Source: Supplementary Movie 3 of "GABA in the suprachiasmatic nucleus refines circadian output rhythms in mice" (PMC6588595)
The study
The authors study what the transmitter GABA does in the suprachiasmatic nucleus (SCN), the central circadian clock of mammals. They culture SCN slices from fetal mice (embryonic day 19 or 20) that lack the vesicular GABA transporter (VGAT), which loads GABA into synaptic vesicles, or GABA-synthesising enzymes, and record firing, calcium and a PER2 clock reporter.

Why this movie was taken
To compare intracellular calcium over minutes in the two genotypes. Left panel: wild-type slice ("WT"). Right panel: VGAT-/- slice ("Vgat KO"). Green is GCaMP6s, a calcium sensor delivered by AAV under the human synapsin-1 promoter; it is brighter when calcium rises. Slices are coronal, containing the paired SCN, and lie on a multi-electrode dish; the regularly spaced black spots are electrodes (20 x 20 µm each). Images were taken with an EM-CCD camera, 330 ms exposure, every 3 s for 30 min. The printed clock is in seconds (1 to 1798). No scale bar is visible.

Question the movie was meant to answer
How does the calcium signal behave over 30 min in each slice, and does it differ between the genotypes in time or space?

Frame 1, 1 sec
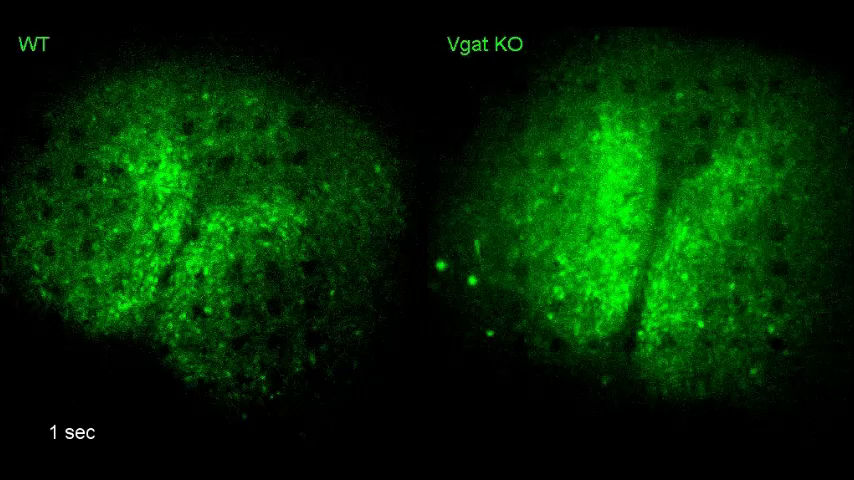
The paired suprachiasmatic nuclei lie either side of the third ventricle, seen in both slices as a dark midline cleft flanked by densely packed, GCaMP6s-expressing neurons. The synapsin promoter favours neurons, so the sensor mostly reports calcium in their cell bodies and in the mesh of processes between them.

Each SCN neuron runs its own transcriptional clock, which sets its excitability over the day. Spikes open voltage-gated calcium channels, and internal stores add to the signal. Nearly all these neurons are known to make GABA, alongside peptides such as VIP and vasopressin. Without VGAT, neurons can still synthesise GABA but cannot load it into synaptic vesicles, while peptide release should not directly require this transporter. The movie therefore tests what fast GABA signalling does to calcium over seconds to minutes, too short a window to follow a circadian cycle.

At 1 s, wild-type neurons appear as a grainy mosaic of brighter and dimmer cells. In the knockout, a band beside the ventricle glows more strongly and continuously, with individual somata blurred together. Many knockout cells may be high in calcium together, but sensor expression, cell packing or slice thickness could produce the same picture. Only changes over time can separate these.

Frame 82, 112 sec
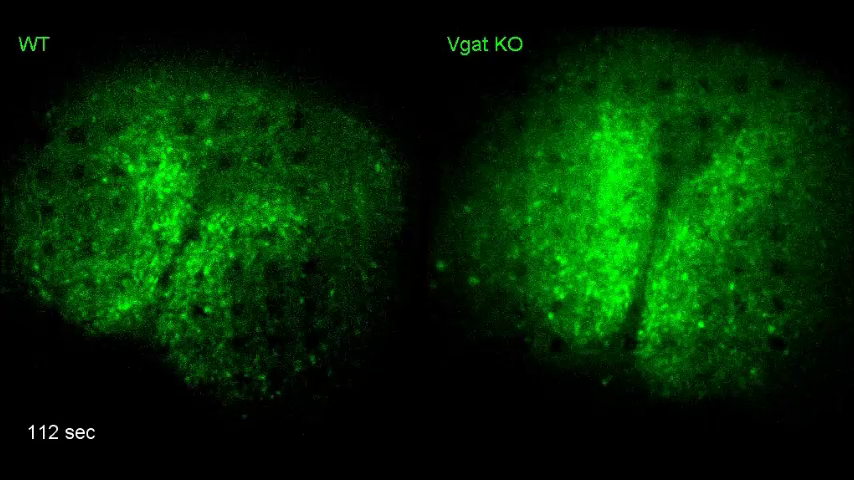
Neither SCN shows a clear nucleus-wide calcium wave or synchronous surge over these 111 s. In both slices the same somata stay bright beside the ventricle and the overall pattern holds, with only small flicker. This persistence suggests that much of the pattern reflects stable differences in baseline calcium, sensor expression or tissue depth. The knockout's stronger glow is therefore not yet evidence of shared excitation.

The wild-type tissue dorsal and lateral to one SCN, outside its dense cell mass, is about a third brighter at 112 s, with faint streaks that resemble neurites, while both nuclei barely change. The same tissue was equally bright at 1 s and slightly raised at 46 s, so this is recurring, synchronous extra-SCN activity rather than flicker. Action potentials invading axons and dendrites probably raise calcium there through voltage-gated channels. In a companion recording of this slice at about ten frames per second, the same region pulses roughly every 4 s for one to two seconds, so 3 s sampling catches only some pulses.

A few isolated cells beyond the knockout slice's edge dim over the first 25 s and stay dim while neighbouring tissue holds steady, so calcium is probably falling in those cells. Whether they belong to the slice's network is not yet clear.

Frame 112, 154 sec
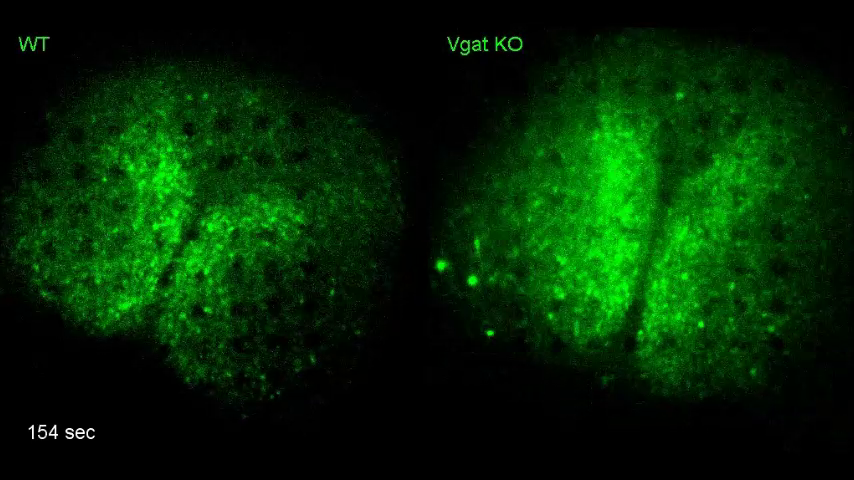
The VGAT-/- slice fires a huge, brief calcium surge in the tissue around the SCN. Two smaller synchronous rises come first: at 118 s calcium outside the nuclei more than doubles, and at 130 s it rises by about a third, each fading within about 3 s. The full surge is absent at 133 s, saturates the display by 139 s, is still strong at 142 s and is largely gone by 148 s. It is strongest dorsal to the SCN and along both lateral flanks. Both nuclei, as outlined by PER2::LUC in a companion movie of this slice, stand out as darker ovals. Their smoother, smaller rise adds no contrast to individual somata, so much of it may be light scattered from outside. Neurons at one lateral edge stay bright longest, some to 154 s, which argues against an illumination flash.

Such near-simultaneous calcium entry probably reflects burst firing opening voltage-gated channels in many neurons. Without vesicular GABA release, excitation may recruit neighbours unchecked, perhaps through glutamatergic neurons outside the SCN. The smaller rises look like recruitment that stalled. The fast fall suggests that bursts end themselves, through potassium currents, calcium pumping or synaptic depression.

The outlying cells light up with the surge, so they probably share its network. Wild-type extra-SCN tissue pulses only modestly, at 127 and 139 to 148 s, with nothing comparable.

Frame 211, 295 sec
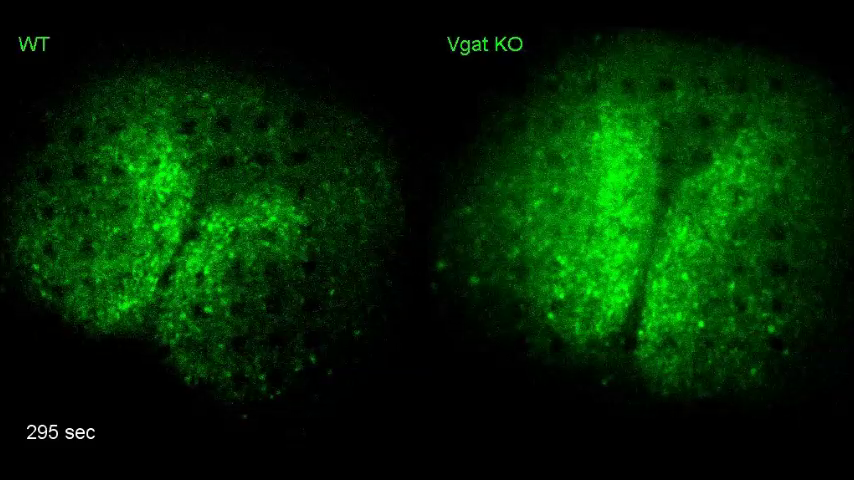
The VGAT-/- network has returned to a quiet state after its surge. Its outlying cells are still bright at 154 s but dim by about 180 s and stay low. GCaMP6s itself usually decays within a few seconds, so those cells probably held calcium high after the main burst, through continued firing or slow clearance.

Calcium does not simply return to its earlier level. Tissue outside the nuclei settles about 12% lower and both nuclei about 5% lower, then recover part of the loss by 295 s. The nuclear dip is too large to be just the outside dip scattered inward, so SCN firing is probably suppressed too, although some sensor bleaching could add to it. No second surge or partial rise appears in this interval. A long quiet phase would fit slow recovery of synaptic vesicles or of potassium-current-driven hyperpolarisation.

In wild type, the tissue dorsal and lateral to one SCN brightens by a quarter to a third at 163 to 169, 190, 211, 223 and 280 s, each time briefly. These are repeated synchronous pulses of extra-SCN neurons and probably their neurites. The wild-type nuclei do not visibly join in.

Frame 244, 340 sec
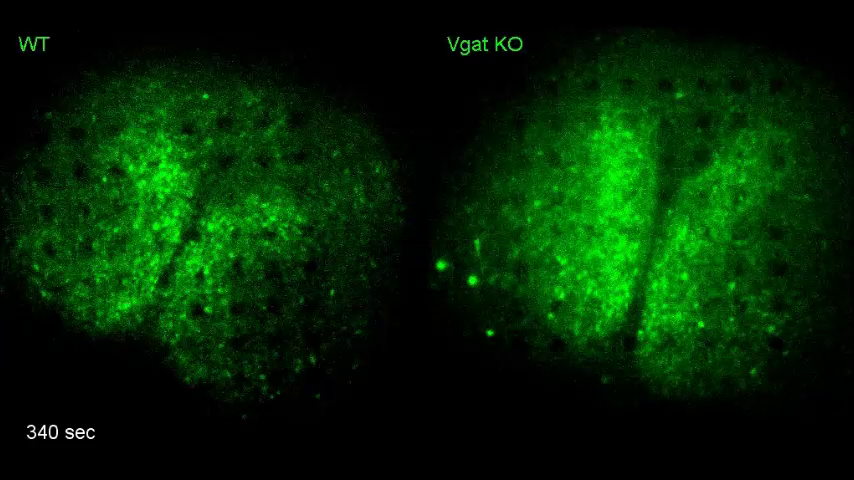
The VGAT-/- network fires again. A partial rise comes first: at 298 s calcium outside the nuclei doubles, then subsides by 301 s without a full burst. Calcium is quiet at 316 s, doubles again at 319 s, saturates the display at 322 s and is largely back to baseline by 331 s. The pattern repeats that of the first surge, strongest dorsal to the SCN and along the lateral flanks, with both nuclei darker. This repetition suggests a fixed excitable circuit, probably driven by tissue around the SCN. Scattered light may explain much of the nuclear glow, so SCN recruitment is uncertain.

The two surges are 183 s apart, with no full surge between them. The stalled rise at 298 s suggests that the network became excitable before it could ignite fully, as slow recovery followed by rapid recruitment would predict.

Edge neurons, some with visible processes, and a few dorsal cells stay bright at 331 s. Several edge cells persist to 340 s, again suggesting prolonged firing or slow calcium clearance.

Wild-type nuclei keep their mosaic; tissue dorsal and lateral to one SCN pulses modestly at 322, 331 and 340 s.

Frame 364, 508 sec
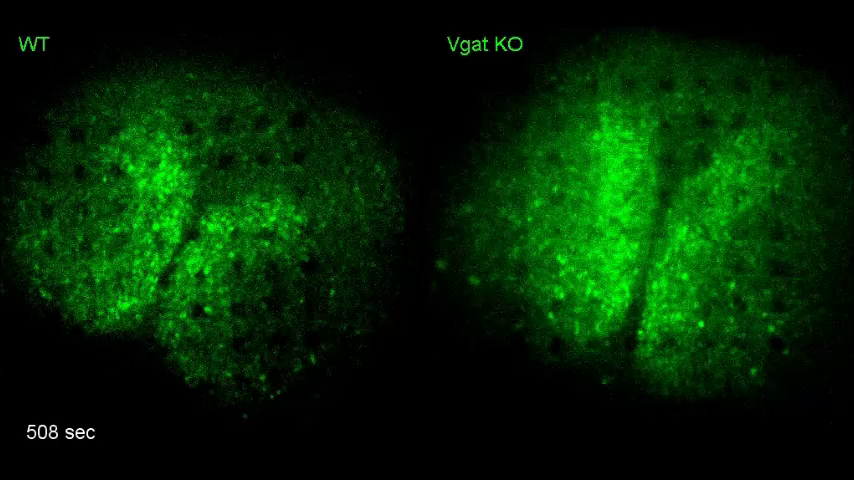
The VGAT-/- network stays in its low-calcium state between bursts: its outlying cells dim to near baseline by about 360 s and stay low to 508 s, and no surge or partial rise appears. Tissue outside the nuclei again settles below its pre-burst level and climbs slowly back, with a smaller dip in the nuclei. It is now 186 s since the last peak, slightly longer than the 183 s between the first two, so the interval is not fixed.

In wild type, the tissue dorsal and lateral to one SCN brightens diffusely by more than half at 394 s, spanning many cells, and smaller pulses recur at 343, 373, 400 to 424, 463 and 490 s. Most last a single 3 s sample or two. This probably reflects synchronous bursts in extra-SCN neurons and their neurites, which end quickly and perhaps are kept small by vesicular GABA release. The wild-type SCN somata keep their mosaic, so this activity does not visibly recruit the nuclei.

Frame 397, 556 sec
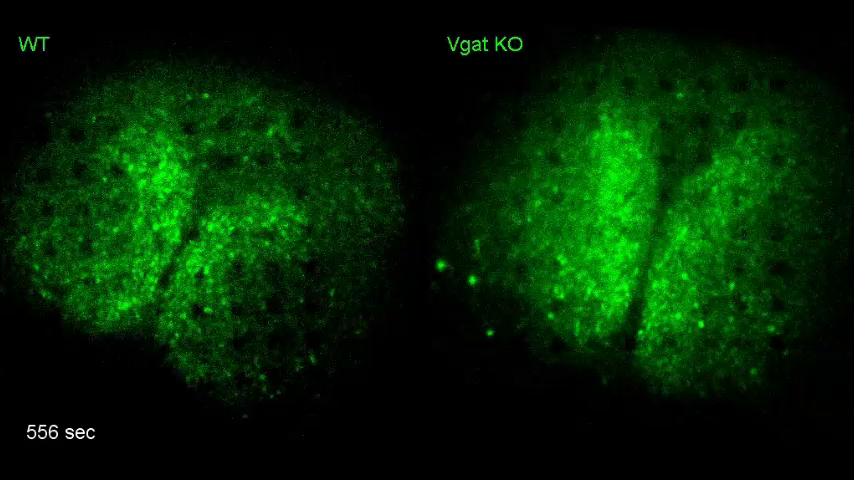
The VGAT-/- network fires a third surge, again after a stalled start: at 514 s calcium outside the nuclei rises by about two thirds and falls back within 3 s. Calcium is near baseline at 526 s, saturates the display by 535 s, breaks up into individual bright somata at 538 s and is mostly down by 547 s. A small rebound at 550 s re-brightens dorsal tissue and the edge cells, so some neurons probably fire a brief after-burst. The surge again dominates dorsal tissue and the lateral flanks, with both nuclei darker, which strengthens the case for a fixed extra-SCN driving circuit. Surges are now 183 and 213 s apart, fitting a loosely regular cycle in which slow recovery, perhaps of vesicles or excitability, precedes explosive recruitment.

The nuclei remain above baseline at 538 s, but scattered light could produce this, so their share is unresolved. A fine process crossing below the ventricle also lights up, suggesting that axons or dendrites carry the activity there. A few edge neurons stay bright to 556 s, as before.

Wild-type calcium shows no surge; dorsal and lateral tissue pulses at 541 and 556 s while the nuclei keep their mosaic.

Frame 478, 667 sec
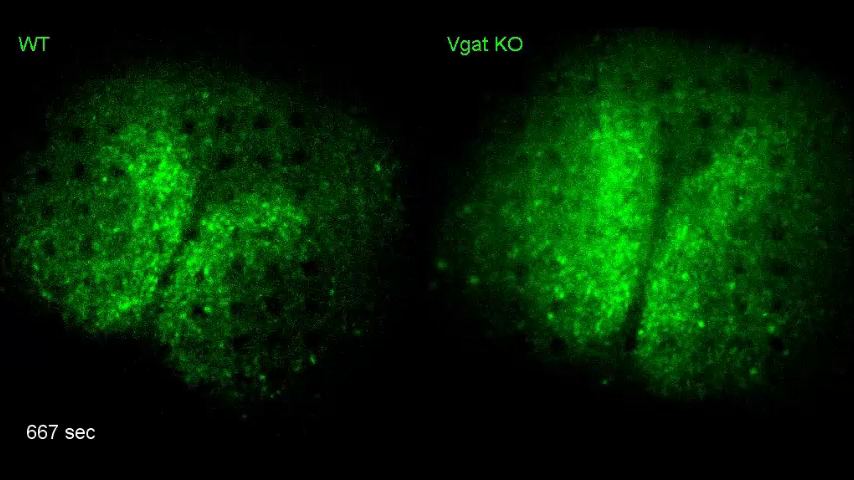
The VGAT-/- network is between bursts, and its calcium has dipped and is climbing back toward the earlier baseline. The outlying cells have dimmed substantially by 577 s and stay low through 667 s. Repeated surges therefore leave no obvious lasting calcium load, probably because pumps and exchangers clear what each burst admits. No surge or clear partial rise appears. Tissue outside the nuclei is only slightly raised by 646 to 667 s, as background firing probably returns. At 667 s about 132 s have passed since the third surge, less than either earlier interval, so silence fits a slow recovery phase but does not test it.

In wild type, tissue dorsal and lateral to one SCN pulses at 562, 577, 601, 619 and 640 s, then brightens by well over half at 661 s, fading by 664 s. The rise at 661 s is diffuse and reaches the far lateral edge, so extra-SCN neurons probably fire together, while a few lateral-edge cells also brighten on their own. The wild-type nuclei again do not visibly follow.

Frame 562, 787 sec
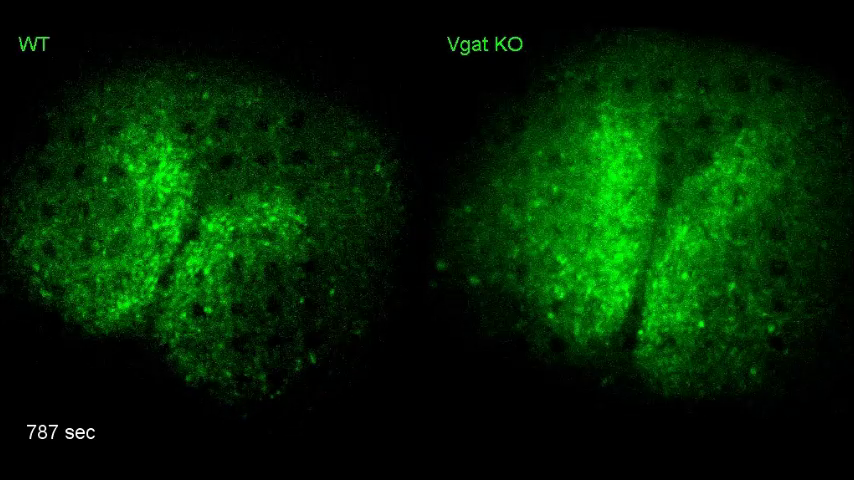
The VGAT-/- network fires a fourth surge at 673 s. Dorsal tissue and one edge saturate, the other flank also brightens, and both nuclei stay darker, as before. By 682 s most calcium has fallen. Several outlying cells and a process still glow strongly at 688 s while the nuclei are near or just below baseline, which fits prolonged firing or slow clearance in those cells. The interval is 138 s, against 183 and 213 s before, so the cycle is less regular than it first looked and any recovery period must vary or be followed by variable ignition. The outlying cells are dim again by 706 s and stay low to 787 s, with no surge or partial rise. Tissue outside the nuclei dips by roughly a tenth after the burst and then recovers.

Wild-type tissue dorsal and lateral to one SCN brightens diffusely at 673, 685, 697, 709, 724, 745, 766 and 778 s, some pulses with faint neurite-like streaks laterally. They mostly last one 3 s sample. The wild-type nuclei keep their mosaic, so this repeated, modest population activity still does not visibly recruit the clock neurons.

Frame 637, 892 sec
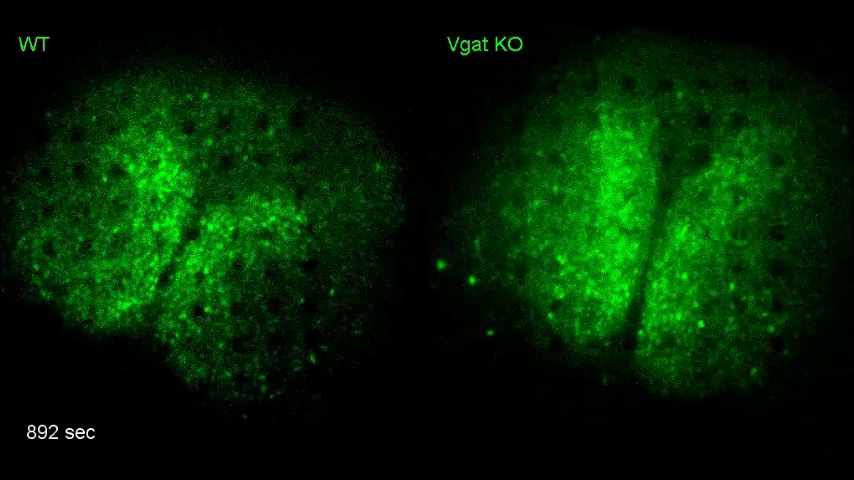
The VGAT-/- network makes several stalled attempts, then fires its fifth surge. Calcium outside the nuclei rises by about two thirds at 790 s, more weakly at 799 s, and doubles at 862 s, each time falling back within a few seconds. At 871 s the full surge brightens dorsal tissue and both flanks, with the nuclei darker. By 874 s edge neurons and their processes glow intensely, along with scattered dorsal cells and the process below the ventricle. The nuclei show a diffuse glow rather than brighter individual somata, so their share in the burst remains uncertain.

By 892 s only a few outlying cells stay bright. The interval since 673 s is 198 s. The first partial rise came 117 s after the previous surge, so the circuit probably regains some excitability by then, but ignition still needs a chance coincidence of activity.

Lateral and dorsal knockout tissue is about 13% dimmer at 892 s than before the burst, and the nuclei also dip slightly. Burst-activated potassium currents or depleted synapses may briefly silence firing, consistent with slow recovery.

The wild-type nuclei keep their mosaic; tissue around them pulses at 814, 829, 841, 853 and 865 to 871 s.

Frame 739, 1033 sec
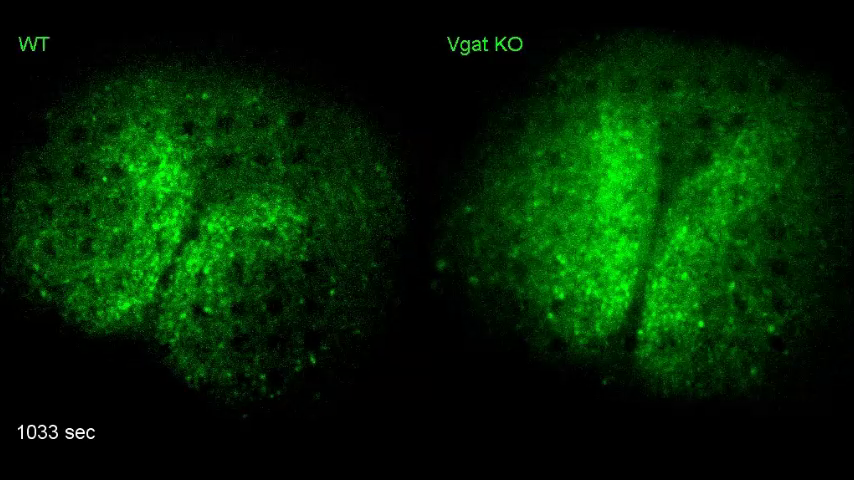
The VGAT-/- network sits in its quiet phase. The outlying cells have dimmed by 916 s and stay low through 1033 s, so the burst again leaves no lasting calcium load. Lateral and dorsal knockout tissue, dimmed just after the burst, climbs back most of the way by 1033 s, and so does the smaller dip in the nuclei. Recovering background firing could explain this, as the slow-recovery idea predicts. The last surge peaked 162 s ago, within the range of earlier intervals, so another burst could be close. No surge or partial rise is seen. Three of the four earlier intervals already held a stalled rise by this stage, so this silence is unusually clean.

Wild-type tissue dorsal and lateral to one SCN brightens by about half at 898 s and more modestly at 919, 967 and 991 s, with only a faint rise at 1033 s. This probably reflects further brief episodes of synchronous extra-SCN activity. The wild-type nuclei keep their mosaic and do not visibly join in.

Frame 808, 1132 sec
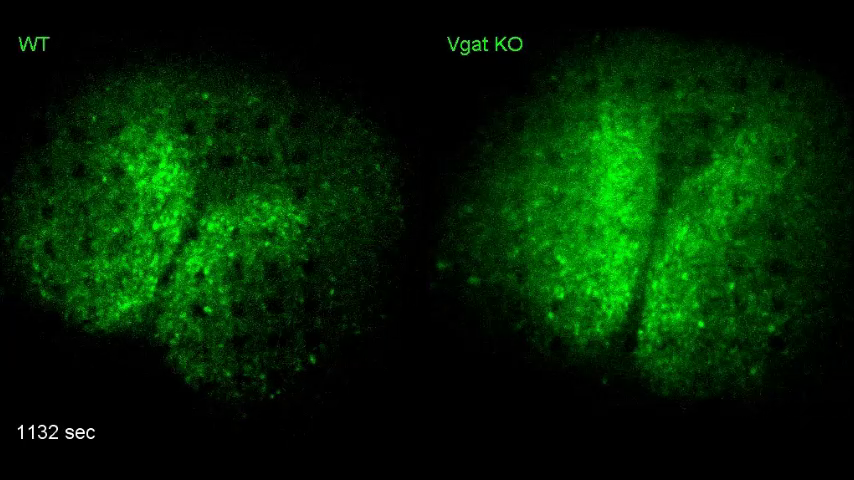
The VGAT-/- network repeatedly begins to fire but does not ignite. Calcium outside the nuclei rises by about a third at 1039 s, by about 70% at 1060 s, by a quarter at 1093 s and again by about 70% at 1123 s, each time returning toward baseline within 3 to 6 s. These rises have the same dorsal and lateral distribution as the full surges. The outlying cells brighten with each and fade within a few seconds, instead of glowing for 20 s as after a full surge. Some 261 s have now passed since the last surge, longer than any earlier interval. Recovery alone therefore does not set the timing: the circuit is excitable enough to start, but recruitment stalls, perhaps because too few neurons or synapses are ready at once.

Wild-type tissue dorsal and lateral to one SCN pulses at 1063, 1075 and 1090 s, strongest at the last. These small rises suggest brief, self-limited population activity, more frequent than the knockout's events. The wild-type nuclei do not visibly follow, suggesting weak coupling to this activity.

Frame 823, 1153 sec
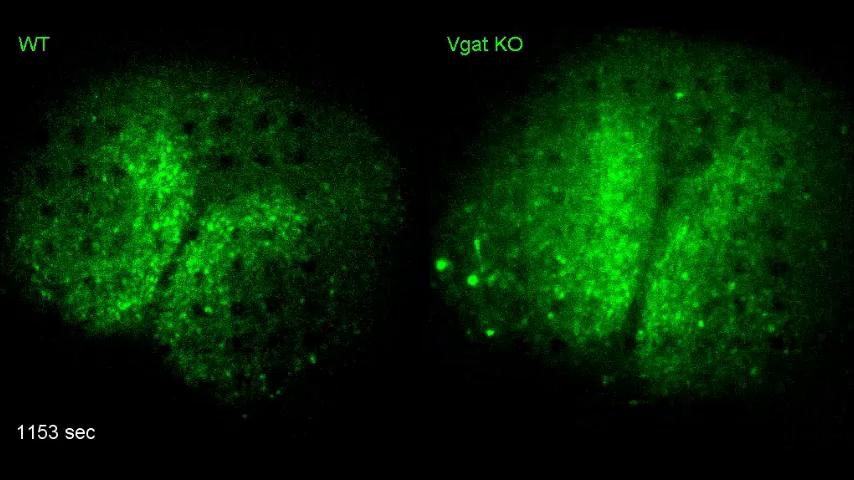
The VGAT-/- network fires another full surge, and its onset is visible. At 1135 s calcium roughly doubles across the tissue outside the nuclei, most strongly dorsal to them, with a smaller rise at the edge. By 1138 s dorsal tissue and one lateral edge saturate and the other flank nearly does, while both nuclei remain darker. A companion recording at about ten frames per second shows the same sequence: a partial pulse appears first dorsal to the nuclei, spreads around them within about 0.2 s, dips, and is followed about a second later by the full burst. This ordering supports recruitment by extra-SCN tissue, with the edge cells probably following.

Most calcium has fallen by 1144 s, while edge neurons, a process and one dorsal cell remain bright to 1153 s. Lateral tissue is by then falling toward or below its pre-surge level.

The interval since 871 s is 267 s, the longest so far, and it contained several stalled rises, so timing is quite variable. Wild-type tissue brightens modestly dorsally at 1138 s, without visible recruitment of its nuclei.

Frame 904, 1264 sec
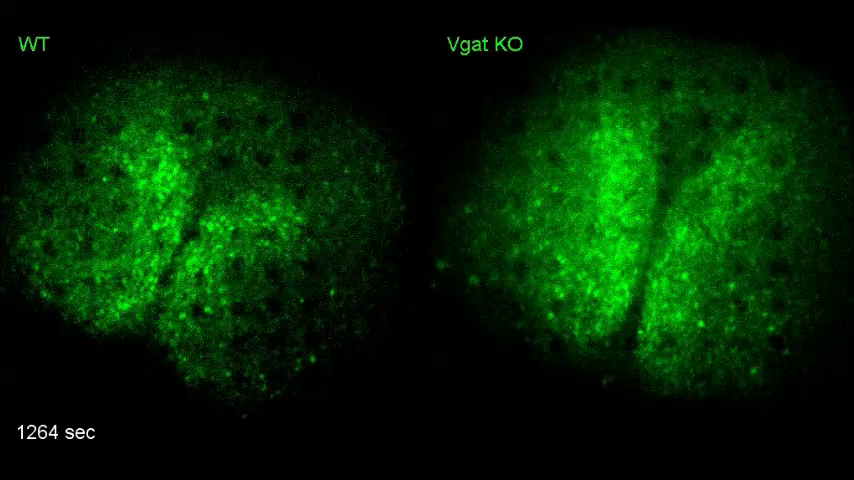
The VGAT-/- network is back in its quiet phase. The outlying cells, their process and the surrounding edge tissue have dimmed by 1174 s, and neither a surge nor a partial rise appears through 1264 s. Tissue outside the nuclei is more than a tenth dimmer than before the burst and climbs back gradually, with smaller dips in the nuclei. The last burst peaked about 126 s ago, so silence is still compatible with slow recovery. Two outlying cells remain faintly visible throughout, probably from resting calcium or strong sensor expression.

Wild-type tissue dorsal and lateral to one SCN brightens diffusely at 1168 to 1177 s and again by more than half at 1186 s, fading by 1189 s, with smaller pulses at 1195, 1219, 1252 and 1261 s. Each lasts only a few seconds. That fits brief extra-SCN population activity, in which vesicular GABA release may limit recruitment. The wild-type nuclei keep their mosaic, again without visibly joining.

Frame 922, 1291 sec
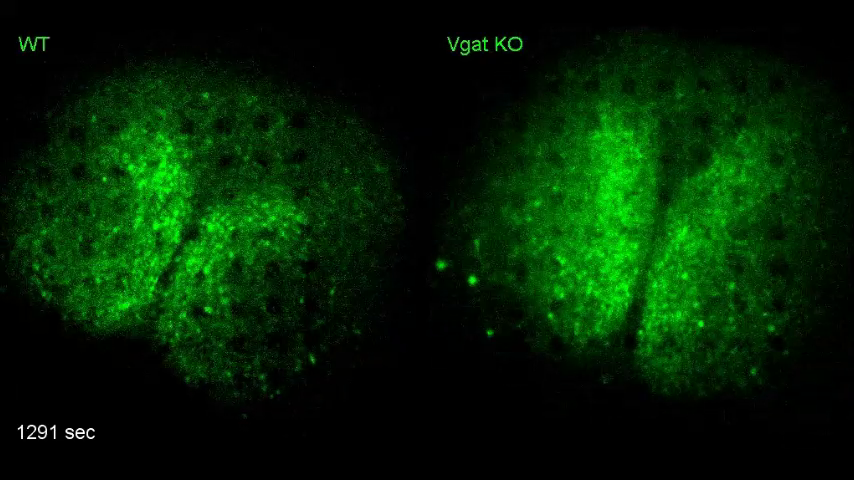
The VGAT-/- network fires another full surge 135 s after the last one, close to the 138 s that separated the third and fourth. Recovery can thus finish well before some bursts begin, so chance recruitment probably sets much of the timing.

The order repeats: at 1270 s calcium outside the nuclei has already tripled, dorsal tissue most of all, with the edge and the outlying cells also well above baseline. By 1273 s dorsal tissue and one edge saturate, the other flank brightens, and both nuclei stay darker. Glow partly fills the ventricular cleft, so scattered light probably inflates signal in the adjoining nuclei. Most calcium has fallen by 1279 s, but edge cells, a process and one dorsal cell outlast it; only a few outlying cells persist at 1291 s. Dorsal and lateral tissue ends below its pre-burst level, implying suppressed background firing.

Wild-type extra-SCN tissue brightens by about half at 1273 s, with neurite-like streaks, and is dimmer by 1279 s; its nuclei keep their mosaic.

